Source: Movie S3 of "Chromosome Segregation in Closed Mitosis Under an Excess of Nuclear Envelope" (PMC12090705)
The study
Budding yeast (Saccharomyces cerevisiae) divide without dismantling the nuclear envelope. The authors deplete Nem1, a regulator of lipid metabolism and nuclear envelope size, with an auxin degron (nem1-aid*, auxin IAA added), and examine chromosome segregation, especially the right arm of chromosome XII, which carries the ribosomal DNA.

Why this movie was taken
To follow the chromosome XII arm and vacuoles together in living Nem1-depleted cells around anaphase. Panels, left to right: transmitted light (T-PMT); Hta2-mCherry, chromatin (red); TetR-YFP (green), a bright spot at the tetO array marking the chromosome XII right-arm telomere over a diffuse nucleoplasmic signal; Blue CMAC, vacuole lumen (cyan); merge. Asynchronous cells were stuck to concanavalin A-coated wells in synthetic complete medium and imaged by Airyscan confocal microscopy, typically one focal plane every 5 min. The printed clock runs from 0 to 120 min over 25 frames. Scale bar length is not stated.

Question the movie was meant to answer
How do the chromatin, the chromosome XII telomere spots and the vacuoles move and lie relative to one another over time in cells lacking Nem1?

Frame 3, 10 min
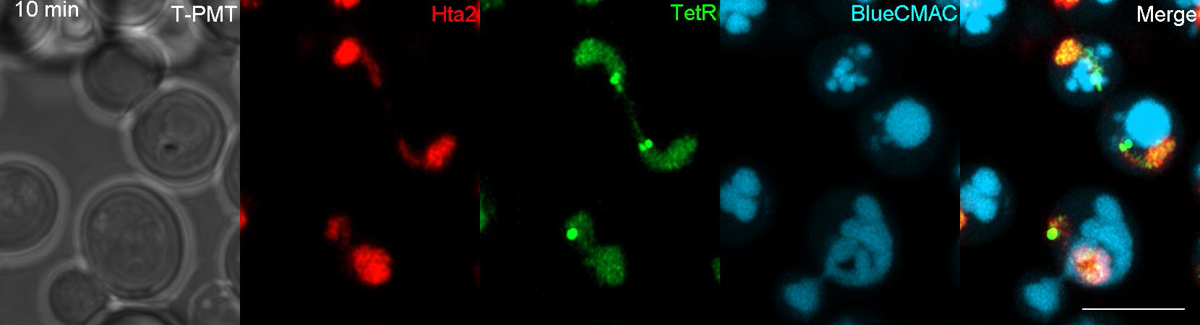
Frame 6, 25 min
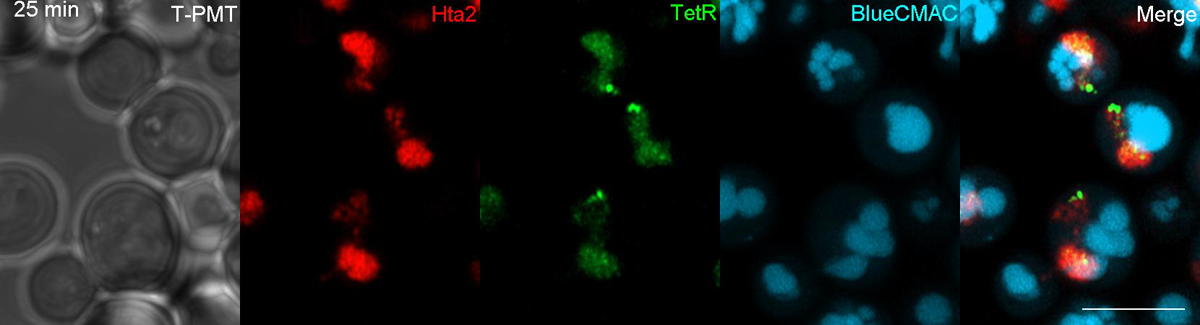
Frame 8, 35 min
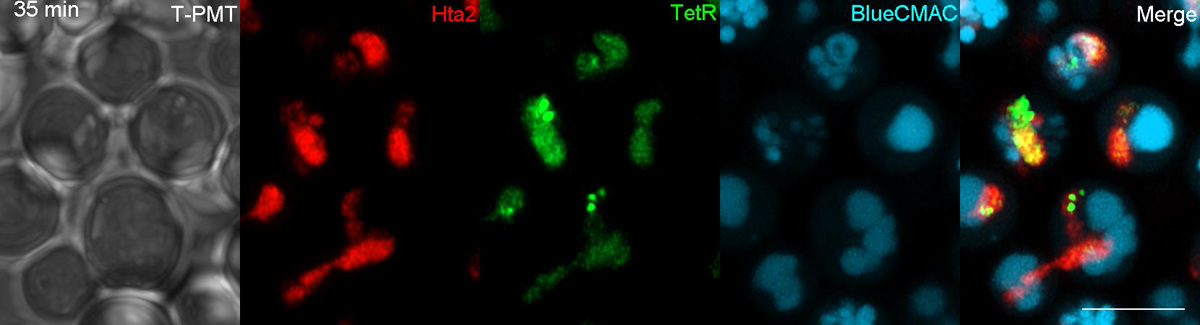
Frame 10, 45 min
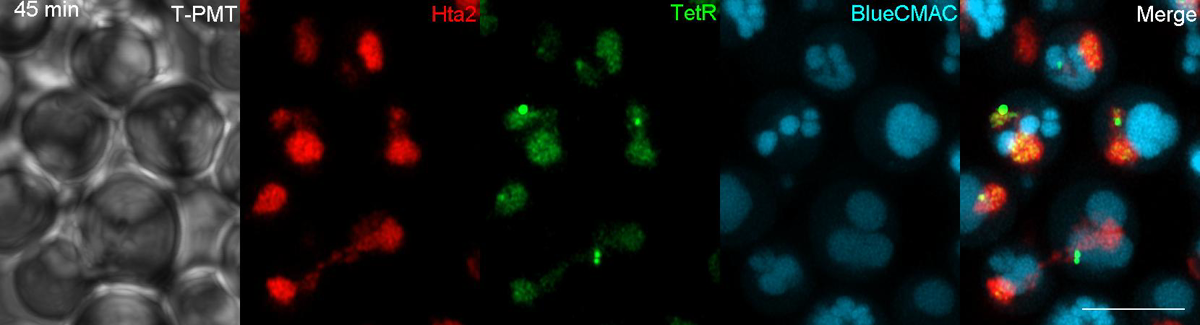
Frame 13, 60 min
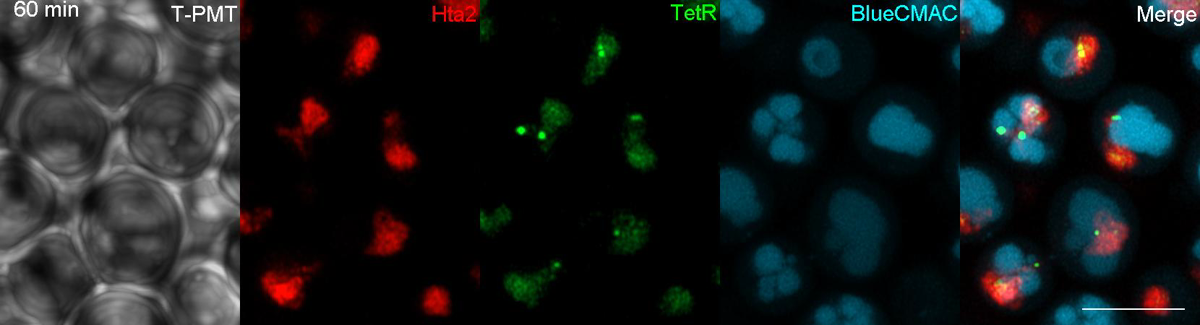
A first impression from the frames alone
The broad distal nuclear lobe collapses as the nucleus elongates into the bud, as if spare envelope feeds anaphase. Seen: at 20-30 min weak Hta2 spreads through a broad lobe, ring-like at 20 min, with telomere spots at its far edge. At 35 min, in the first frame with chromatin through the neck, it is a narrow stalk. It is a stub at 40 min and the telomeres are at the bridge at 45 min. Known: closed mitosis needs extra nuclear surface, and Nem1 loss gives surplus envelope. Inference: the lobe may act as a membrane reservoir drawn into the elongating nucleus, so arm recoil would partly follow membrane flow and not only condensin compaction. The notes explain the shortening by pulling and condensin and do not consider membrane transfer. A change of focal plane or plain chromatin pulling could look the same.

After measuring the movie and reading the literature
Side lobe of yeast nucleus reabsorbed during anaphase
In one of one yeast cell with this side-pointing shape, a nuclear lobe carrying the end of chromosome XII disappears over about ten to fifteen minutes as the nucleus divides, which the authors already describe for this very cell; whether its membrane feeds the dividing nucleus was not tested.

The key tests cannot be run here: the movie has no envelope, rDNA or spindle marker, so membrane transfer and chromatin pulling cannot be separated. What follows rests on one cell.

Without Nem1, yeast nuclei carry surplus envelope, and the nucleolar region holding the rDNA bulges out. The large lower cell enters anaphase with a dim second lobe carrying chromosome XII telomere spots at its far edge. The first reader saw it collapse as the nucleus entered the bud and suggested spare membrane feeds anaphase.

The disappearance is real in this cell. Lobe area in the chromatin channel runs 1336, 1098, 371 and 0 px at 30, 35, 40 and 45 min, and low-threshold TetR gives 1085, 875, 364 and 0. The telomeres stay at the tip, then sit together at the bridge.

The timing only partly matches the title. By 35 min the main body had lengthened from 64 to 131 px, of about 160 finally, while 71-98% of the Hta2 lobe area remained, depending on where the lobe is cut. Most loss followed at 40 min, when the body did not lengthen. Three results weaken this order. Whole-nucleus Hta2 varies by tens of percent between these single-plane frames. TetR at high thresholds does not follow the lobe. In Movie S2 a Net1-filled lobe was already lost in the first anaphase frame, so the order holds in 1 of 1 here and 0 of 1 there. Movie S1 cannot test it.

The simplest account is that the nucleolar protrusion is drawn into the bridge as the chromosome XII arm resolves, its envelope following. That lobe membrane contributes surface is plausible but untested.

The finding is already in the source paper. Fig. S6 says this cell showed how the protrusion was 'reabsorbed into the lagging cXIIr sisters (35'-45')'. The text says protrusions are not immediately absorbed when anaphase expansion begins, and Fig. S3A shows them in over 90% of early anaphases with auxin. It proposes that excess envelope is deposited in the bridge and affects arm recoil, and its perimeter data fit absorption. Esc1-induced envelope extensions, by contrast, stay with the mother.

What is left as new is a rough size curve from one cell. A 3D envelope movie every 30-60 s, repeated without condensin, would separate the two causes.

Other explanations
1. Membrane reservoir. About 0.4 that lobe membrane contributes at all (compatible with the best reading); about 0.15 that membrane flow drives the arm's movement. For: envelope perimeter is larger without Nem1 before anaphase but not in anaphase, and the authors say the bridge can assimilate protrusions. Against, in 1 of 1 cell: some 70% of the lengthening (64 to 131 of about 160 px) came while 71-98% of the Hta2 lobe area remained, and most loss fell in a pause. In Movie S2 the lobe went in the same interval as the first lengthening, which fits a reservoir.

2. Focal-plane change as main cause, about 0.15. For: single plane, unstable totals. Against: the stub and telomere can be followed in successive frames, and the cell image shows no isolated break.

3. Empty envelope flare left behind, about 0.15. The loss of nucleoplasmic TetR argues against a filled remnant; a collapsed flare would not be seen.

4. Vacuole pushing or pulling, about 0.15. Vacuoles lie beside the lobe; no vacuole movement was measured against lobe length.

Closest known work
PMC12090705 (source, opened): nearest. Same cell, frames, reabsorption, delay and membrane-into-bridge model. Differs only in naming bridge tension and karyokinesis, not membrane flow, as the link to recoil. Left as new: a rough size curve from one cell.

PMC2222239 (opened at search terms): Esc1-induced envelope 'escapades' stay with the mother (over 95% excluded from daughters) and exclude chromatin; a contrast. It also says membrane remnants of the bridge are normally resorbed after fission.

PMC10298490 (opened at terms): same laboratory's review; envelope made for nuclear extension deforms the nucleus when no spindle stretches it. No lobe absorption in the passages read.

PMC9375157 (opened at terms): vacuole-shaped nuclear lobes and rDNA loops in mitotic arrest. No anaphase reabsorption in the passages read.

PMC4813296 (opened at terms): fission yeast; envelope expansion is needed for nucleolar segregation.

PMC2938479 (abstract only): condensin-promoted arm recoil, the chromatin rival.

PMC7619396, PMC4728079 (abstracts only): lipid control of envelope growth in closed mitosis.

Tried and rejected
Surface estimates from projected area were not used as a membrane budget: one plane, unknown depth, unstable totals. A search for dim nucleoplasm left on the mother mass or bridge was inconclusive, as was the dim-area measure in Movie S2, which falls only from 1326 to 988 px at anaphase onset and does not isolate the lobe; the S2 lobe loss is therefore judged by eye. TetR thresholds of 30 and 45 failed to follow the lobe. Automatic TetR and Net1 regions in Movies S1 and S2 were fragmented. No micrometres are given because the scale bar length is unstated.

